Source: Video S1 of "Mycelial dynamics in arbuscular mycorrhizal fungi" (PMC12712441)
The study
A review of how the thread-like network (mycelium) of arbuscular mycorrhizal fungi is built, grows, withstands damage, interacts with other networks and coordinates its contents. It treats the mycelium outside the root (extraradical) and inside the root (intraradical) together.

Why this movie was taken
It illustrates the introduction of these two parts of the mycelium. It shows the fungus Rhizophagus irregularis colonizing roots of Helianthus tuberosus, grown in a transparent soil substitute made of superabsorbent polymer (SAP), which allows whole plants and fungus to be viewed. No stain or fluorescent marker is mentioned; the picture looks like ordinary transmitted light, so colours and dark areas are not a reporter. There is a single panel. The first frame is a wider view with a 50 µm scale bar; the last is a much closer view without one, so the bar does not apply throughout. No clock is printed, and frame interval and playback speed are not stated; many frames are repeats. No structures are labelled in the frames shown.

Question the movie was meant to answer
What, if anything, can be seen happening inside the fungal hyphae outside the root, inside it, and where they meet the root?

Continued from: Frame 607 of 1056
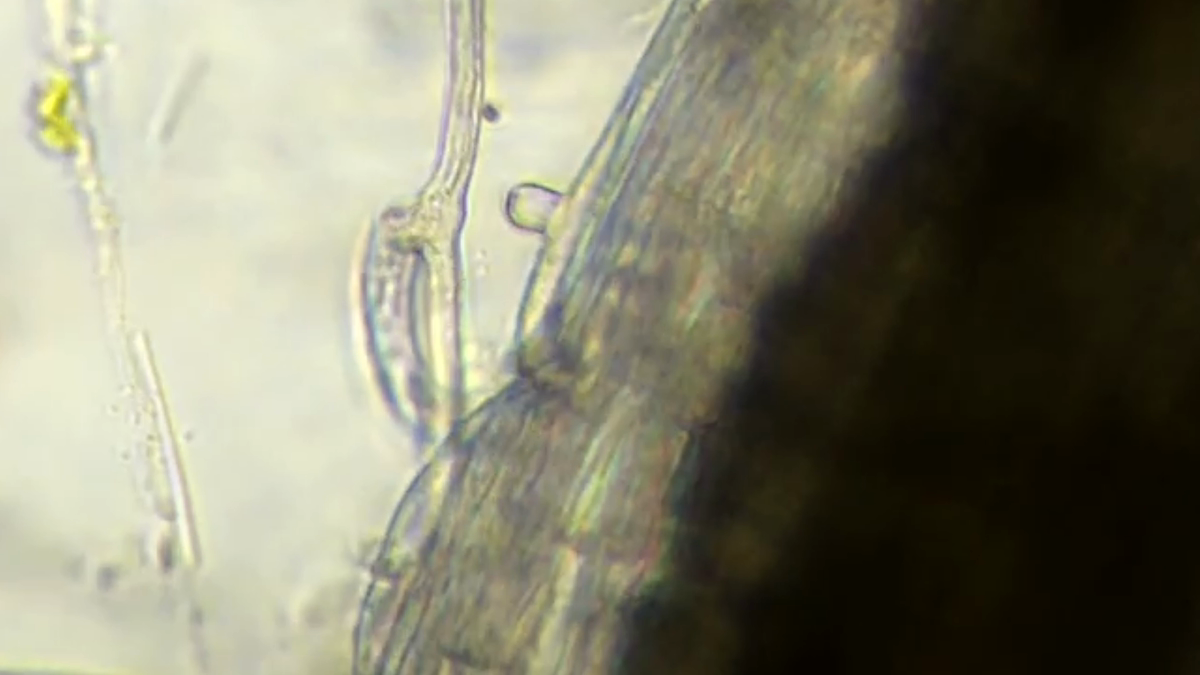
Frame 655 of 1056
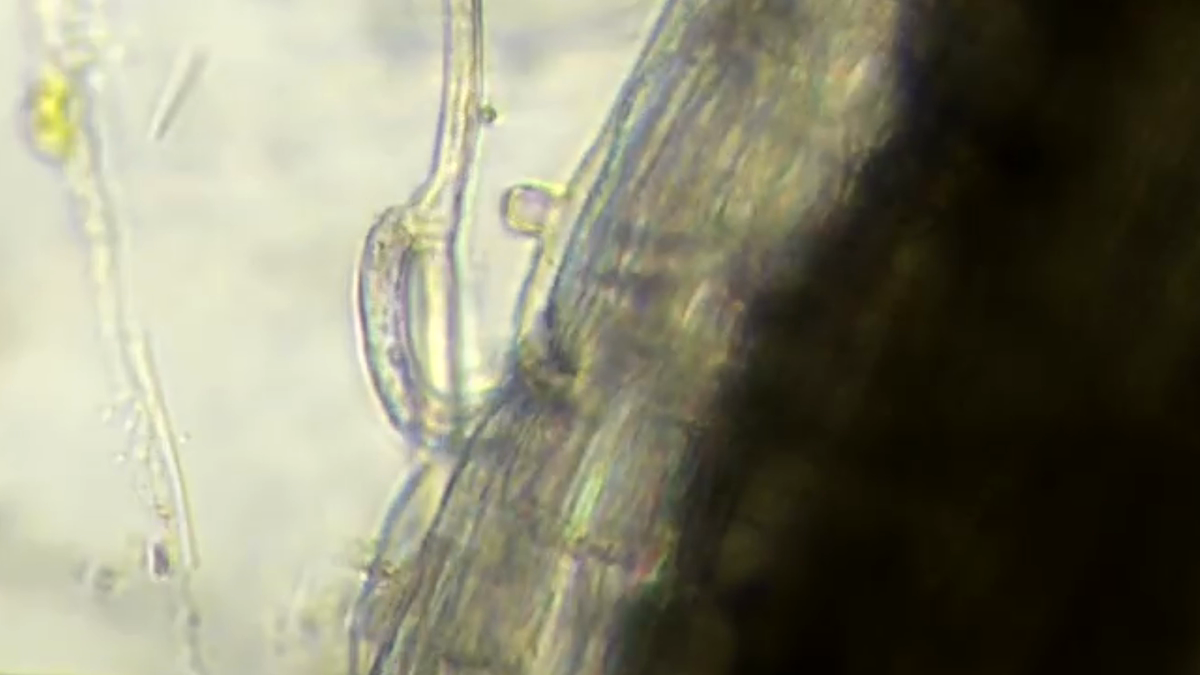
The hypha keeps streaming as focus returns to the side arm. Granules climb the arm and leave by the upright tube at nearly 0.2 µm per frame, and others still descend the lower arm toward the root at about 0.15 µm per frame. The thinning of the granular mass at the shoulder and the sharpening of small bodies in the arm owe something to focus, but the travel of those bodies does not.

The arm's path to the root becomes clearer. Its lower end rounds beneath the straight lower arm and turns up toward the dark folded patch between two epidermal cells, so the arm probably approaches that cell boundary, while the lower arm passes at another depth.

Inside the outer root tissue, dark bands running toward the cortex darken over the same interval. They may be the paired edges seen earlier, but no flow can be followed along them while they are out of focus. Neither the tubes nor the root grows.

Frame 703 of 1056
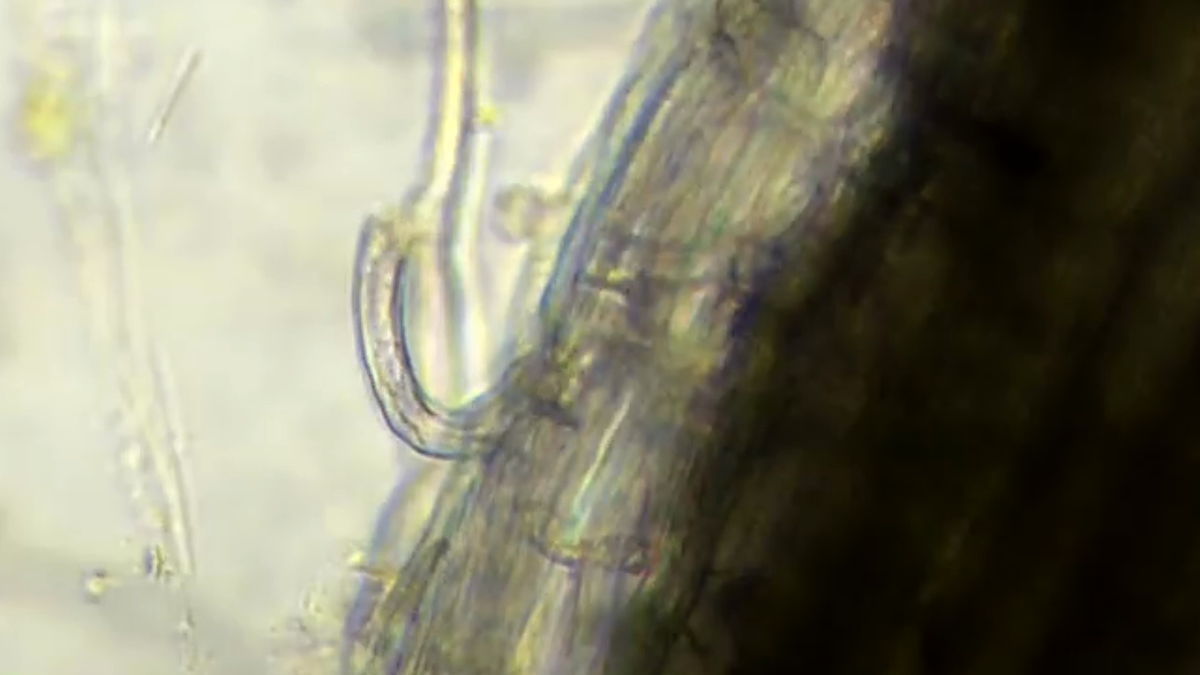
The hypha now reads as one continuous tube from the shoulder around the bend to the root, filled with fine granules that travel outward along its whole visible length. Its lower arm crosses the root's outline and reaches the dark granular patch, where its walls fade. As this region sharpens, slow outward movement reappears at the crossing and just inside it. In arbuscular mycorrhizas generally, hyphae form an attachment pad (hyphopodium) before entering, and the patch could be one, but no pad outline is resolved.

The upright tube and knob blur as the arm sharpens, so the arm slopes through the depth of the view. Granules still pass from the arm into the upright tube, so the link between them holds.

Inside the root, the dark bands resolve into a thin crosswise line, much like another sharpening further along the root. Both could be plant end walls. No movement can yet be followed along the bands, so they neither support nor exclude an inner route. The tube and root do not grow.

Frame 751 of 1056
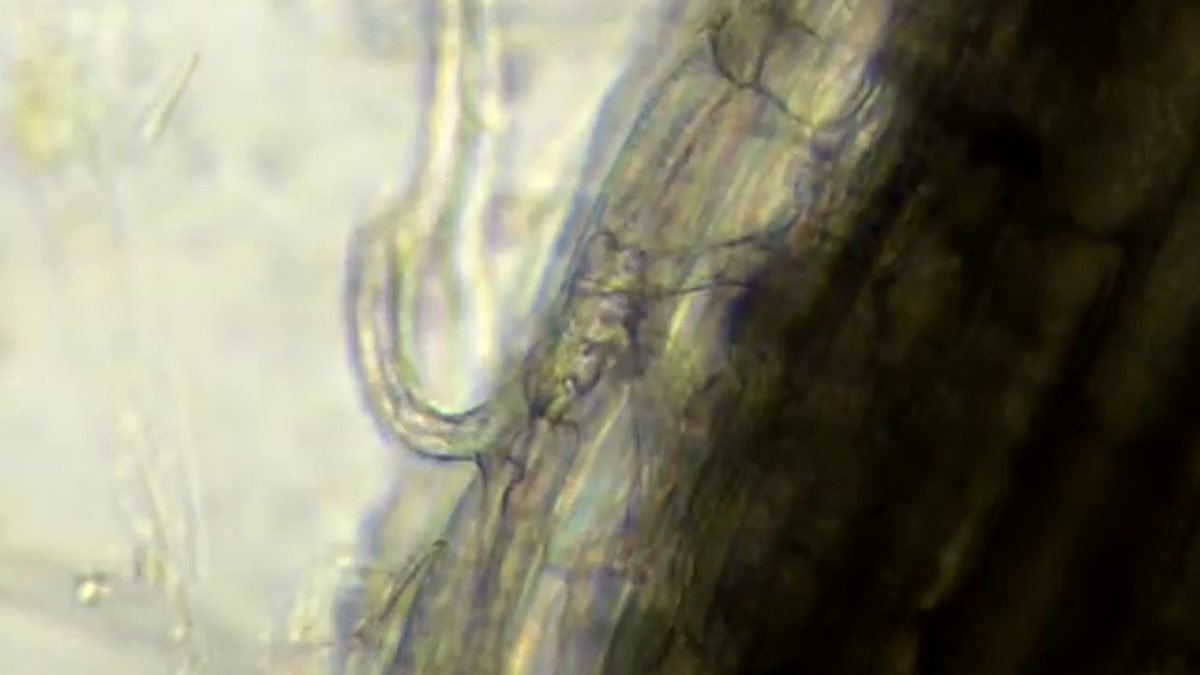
The hypha's stream can now be followed back inside the root. As focus moves further, the dark patch at its lower end resolves into a lobed, dark-edged column extending from the contact point through the outer tissue, about as wide as the hook. Contents inside it move toward the contact point at about 0.1 to 0.15 µm per frame and on into the hook, where they continue outward. At least part of this column is therefore living hypha in line with the hook. Its rounded outlines would fit a hypha looping or coiling in an outer cell, as arbuscular mycorrhizal hyphae often do, although clumped plant contents beside it could add to them.

The single crosswise line of my last note is actually two. The upper one curves into a cell's side wall, and the straighter lower one meets the column; either could be plant wall or the edge of a hypha.

The knob and upright tube fade only through defocus, and the column's dark edges sharpen in place. No structure grows.

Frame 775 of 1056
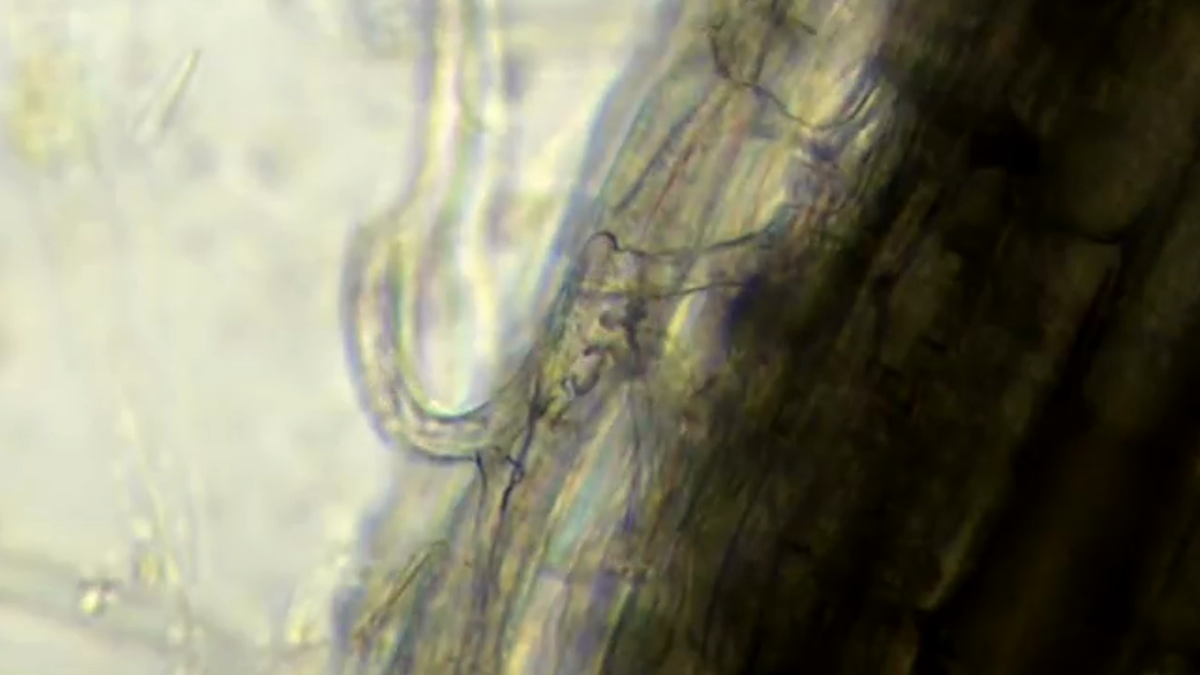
The hypha keeps carrying contents out of the root, with patches moving through the column just inside the contact point at about 0.12 µm per frame and on around the hook. The column's dark, irregular bodies stay where they are while this stream passes, so they are probably fixed structures beside or bounding the flow: folds of a coiled hypha would fit, as would clumped contents of the surrounding plant cell.

The upper crosswise line now joins a small rounded arch at the top of the column, and the straighter line runs below it, roughly one hook-width away. They could be the two sides of one tube heading toward the cortex, or the corner and end wall of an epidermal cell. Little motion can be followed between them in this short interval, so their shape alone does not decide it.

Dark lines beneath the hook also sharpen, probably the boundary between epidermal cells. The hook softens as focus shifts, but its contents still travel. The root and tubes do not grow.

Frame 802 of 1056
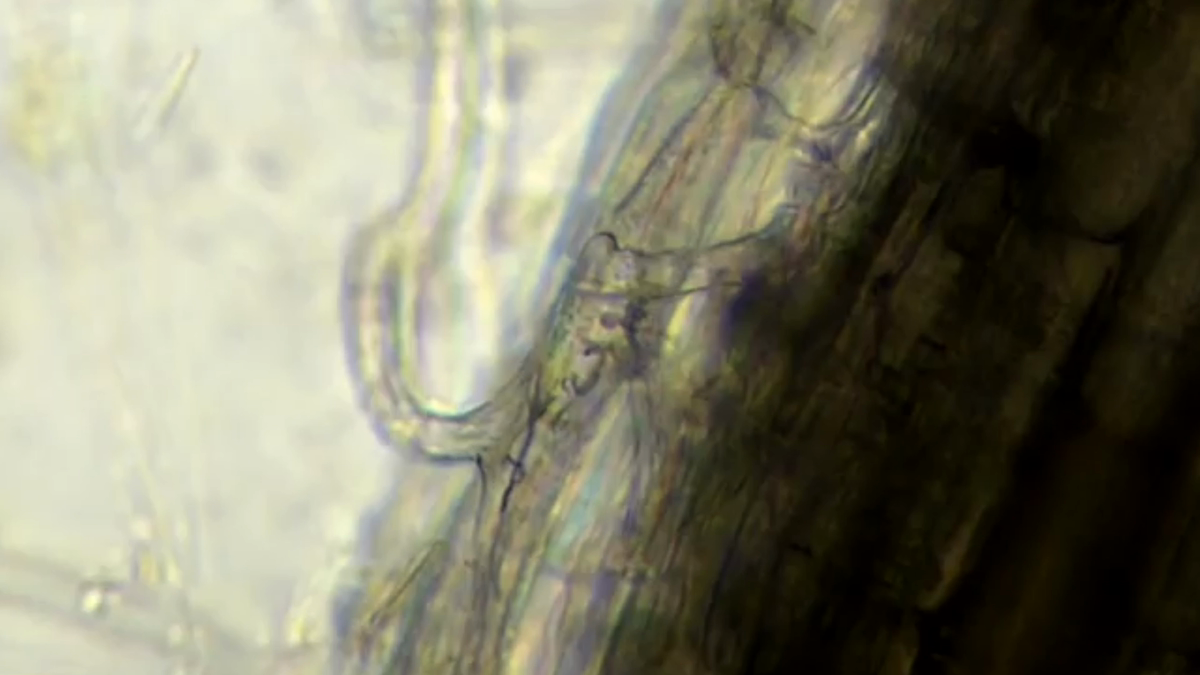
The stream crosses the root surface clearly in this interval: contents just inside the outer epidermis, at the crossing and in the hook all move outward at about 0.12 to 0.17 µm per frame. Slower, fainter movement in the same direction appears in the band between the two crosswise lines leading toward the cortex. Those lines are therefore probably the two sides of one hypha inside the root, even though the upper one also runs along a plant end wall.

A slight focus shift clarifies the plant tissue around it. The long side wall of the cell above the column sharpens and runs down almost to the small arch. The arch bulges at the cell's corner and encloses a small mottled area, so it could be a bend of the hypha where it turns from the crosswise band into the column, or simply a rounded plant corner.

The dark curled bodies below keep their shapes and positions beside the moving contents. The root and tubes do not grow.

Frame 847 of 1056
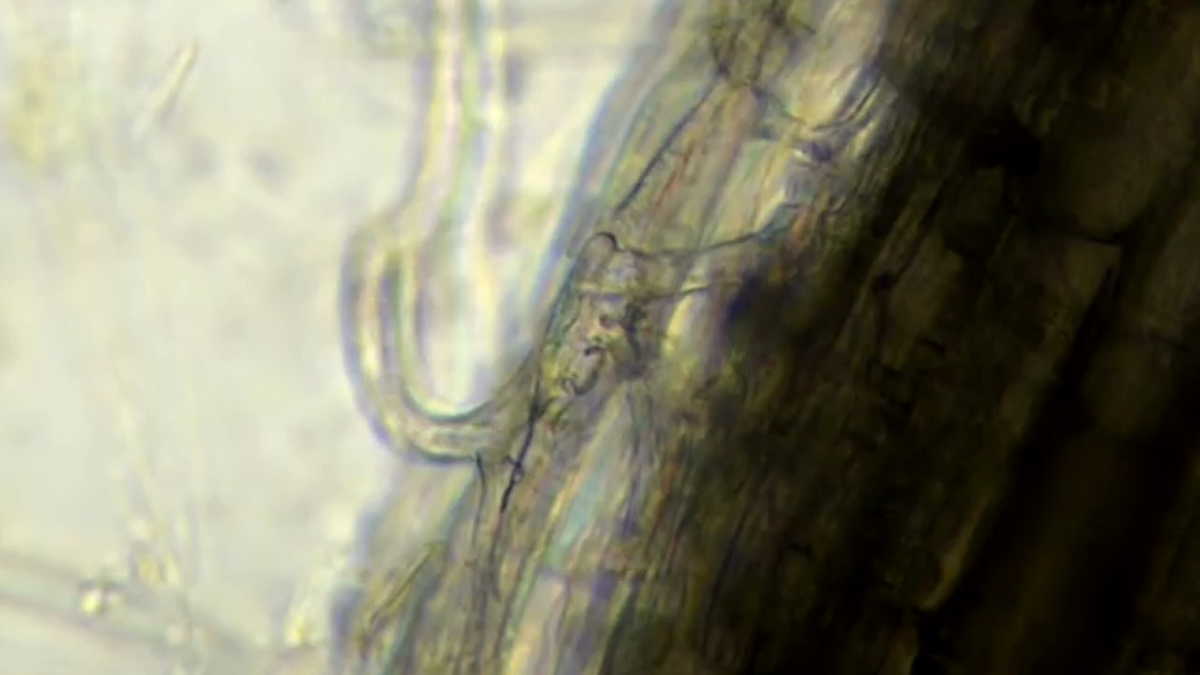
With focus nearly steady, the hypha shows its longest continuous stream so far. Contents move outward from near the dark cortex, along the band between the paired lines, through the column inside the contact point, across the root surface and around the hook. The rate is about 0.1 to 0.15 µm per frame within the root and up to about 0.2 µm per frame outside. The innermost movement lies some 80 to 95 µm along this path from the outer wall. The stretch between is faint, so its continuity is inferred from direction and alignment. Because it sharpens with the plant cell walls, this part probably lies within the outer root tissue and does not run over its surface.

The paired lines therefore read as the two sides of an intraradical hypha about 7 µm wide. The curled bodies stay in place beside the stream, as a fixed hyphal coil or clumped plant contents would.

The changing mottling in the hook's bend is this cytoplasm passing through. No return stream toward the root stands out. The root and tubes do not grow.

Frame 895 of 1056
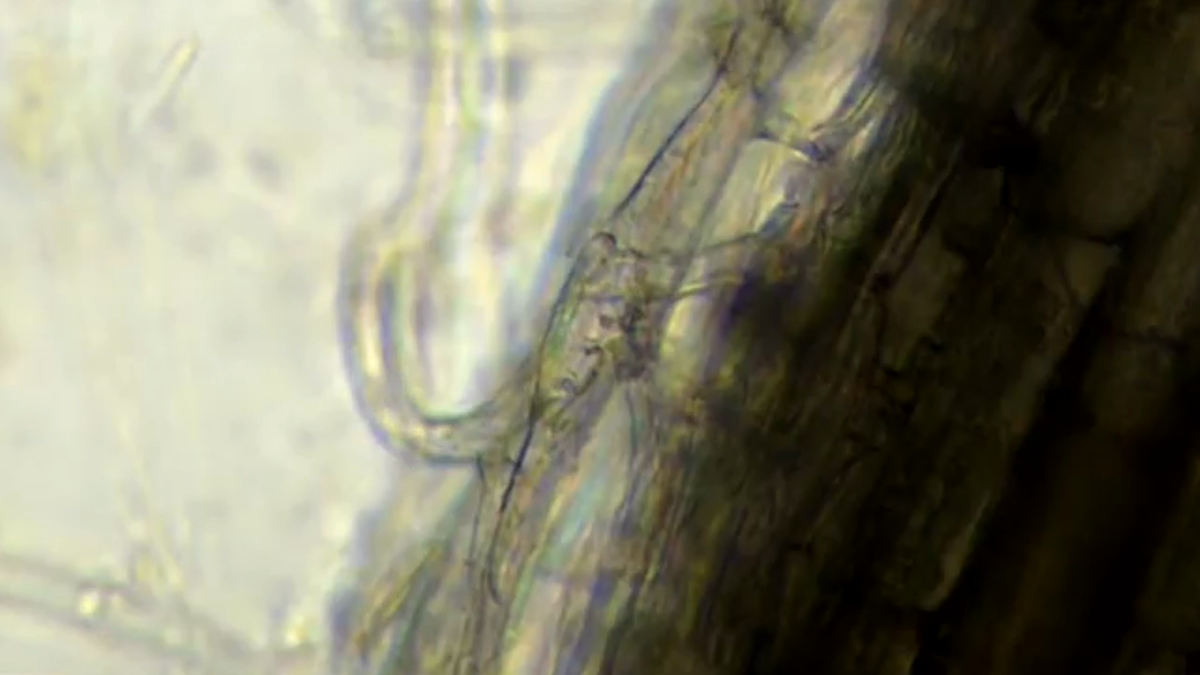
The hypha keeps delivering contents across the root boundary, which itself becomes clearer. The long side wall above the arch links up with the dark line beneath the hook, forming one nearly continuous wall along the root's outer tissue. The hook's lower end meets this wall from outside, and the arch and curled bodies lie just inside it. Granular patches inside and outside move in the same direction, and across the wall line at about 0.17 µm per frame, so the hypha must pass through it, or beside it at a slightly different depth. In arbuscular mycorrhizas generally, the fungus narrows as it penetrates; no narrow opening is resolved here.

The lower curled body loses its clear open-hook outline and the arch softens, both in place, as expected of fixed structures leaving focus. Movement further in, toward the cortex, is fainter in this interval but keeps the outward direction. The root and tubes do not grow.

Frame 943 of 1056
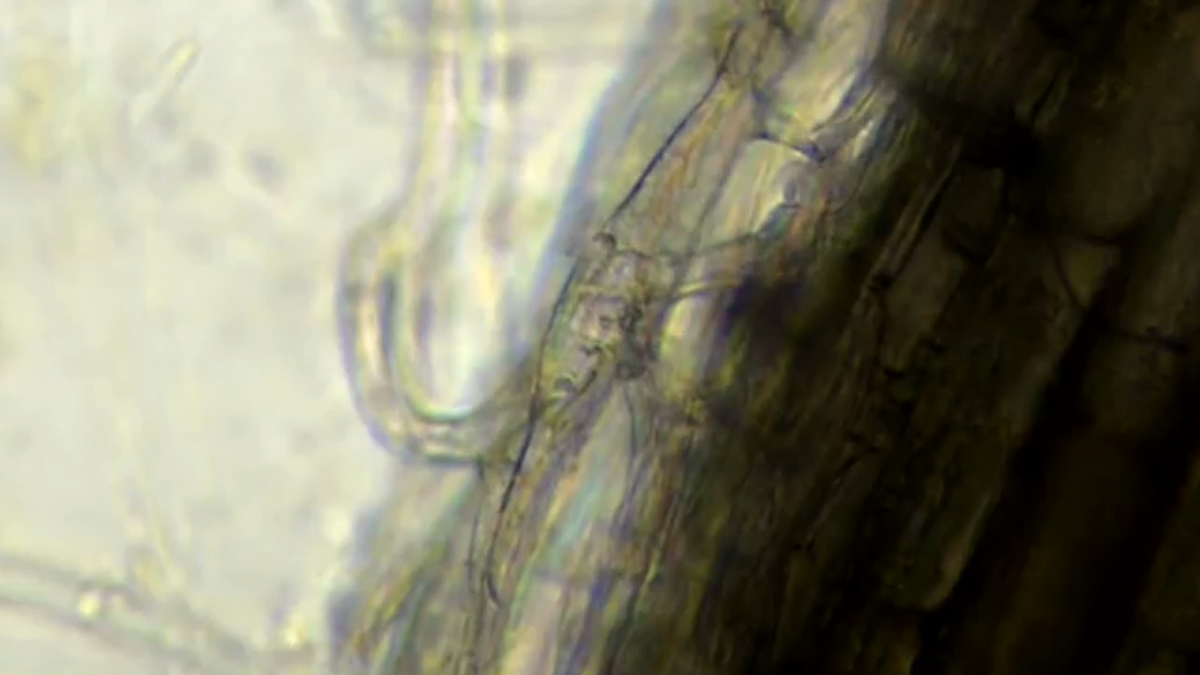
The outward stream persists on both sides of the root surface. Contents inside the long outer wall move toward the hook at about 0.12 µm per frame, cross the wall line and continue around the bend, and similar movement can be followed between the paired lines running toward the cortex. Two lanes converge on the contact point: one from the paired lines and one from the cluster of small rounded outlines. The cluster may therefore include a coiled stretch of the hypha, although its dark edges stay still and clumped contents of the plant cell could lie around it.

The arch shrinks to a small dark knob and the lower curled body loses more of its hooked shape as focus drifts slightly. Further in, a few cortical cell walls become slightly clearer, but no arbuscule can be recognised among them, so whether this hypha serves arbuscules cannot be told. The root and tubes do not grow.

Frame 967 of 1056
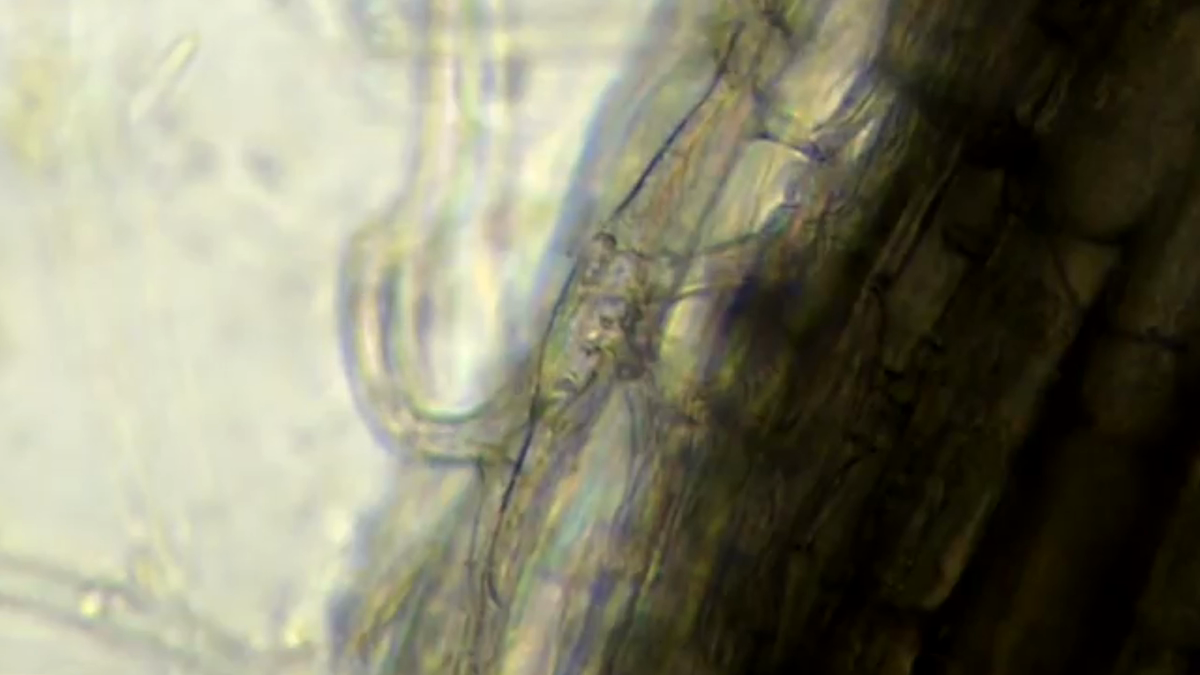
The stream continues unchanged in direction over this short interval: contents cross the outer wall line outward at nearly 0.2 µm per frame and travel around the hook at about 0.1 µm per frame, a rate made uncertain by the blur there. The lower edge of the hook can be followed slightly further, past the thin line beneath it and up to the long outer wall, which agrees with the moving contents in placing the hypha at that wall.

The cluster just inside keeps its dark knob, rounded outlines and lower curled body in place while material moves past them, so they behave as fixed structures such as hyphal coils or clumped plant contents. Movement between the paired lines is too faint to follow well here. The root and tubes do not grow, so over this time the hypha is working as a conduit and not visibly extending.

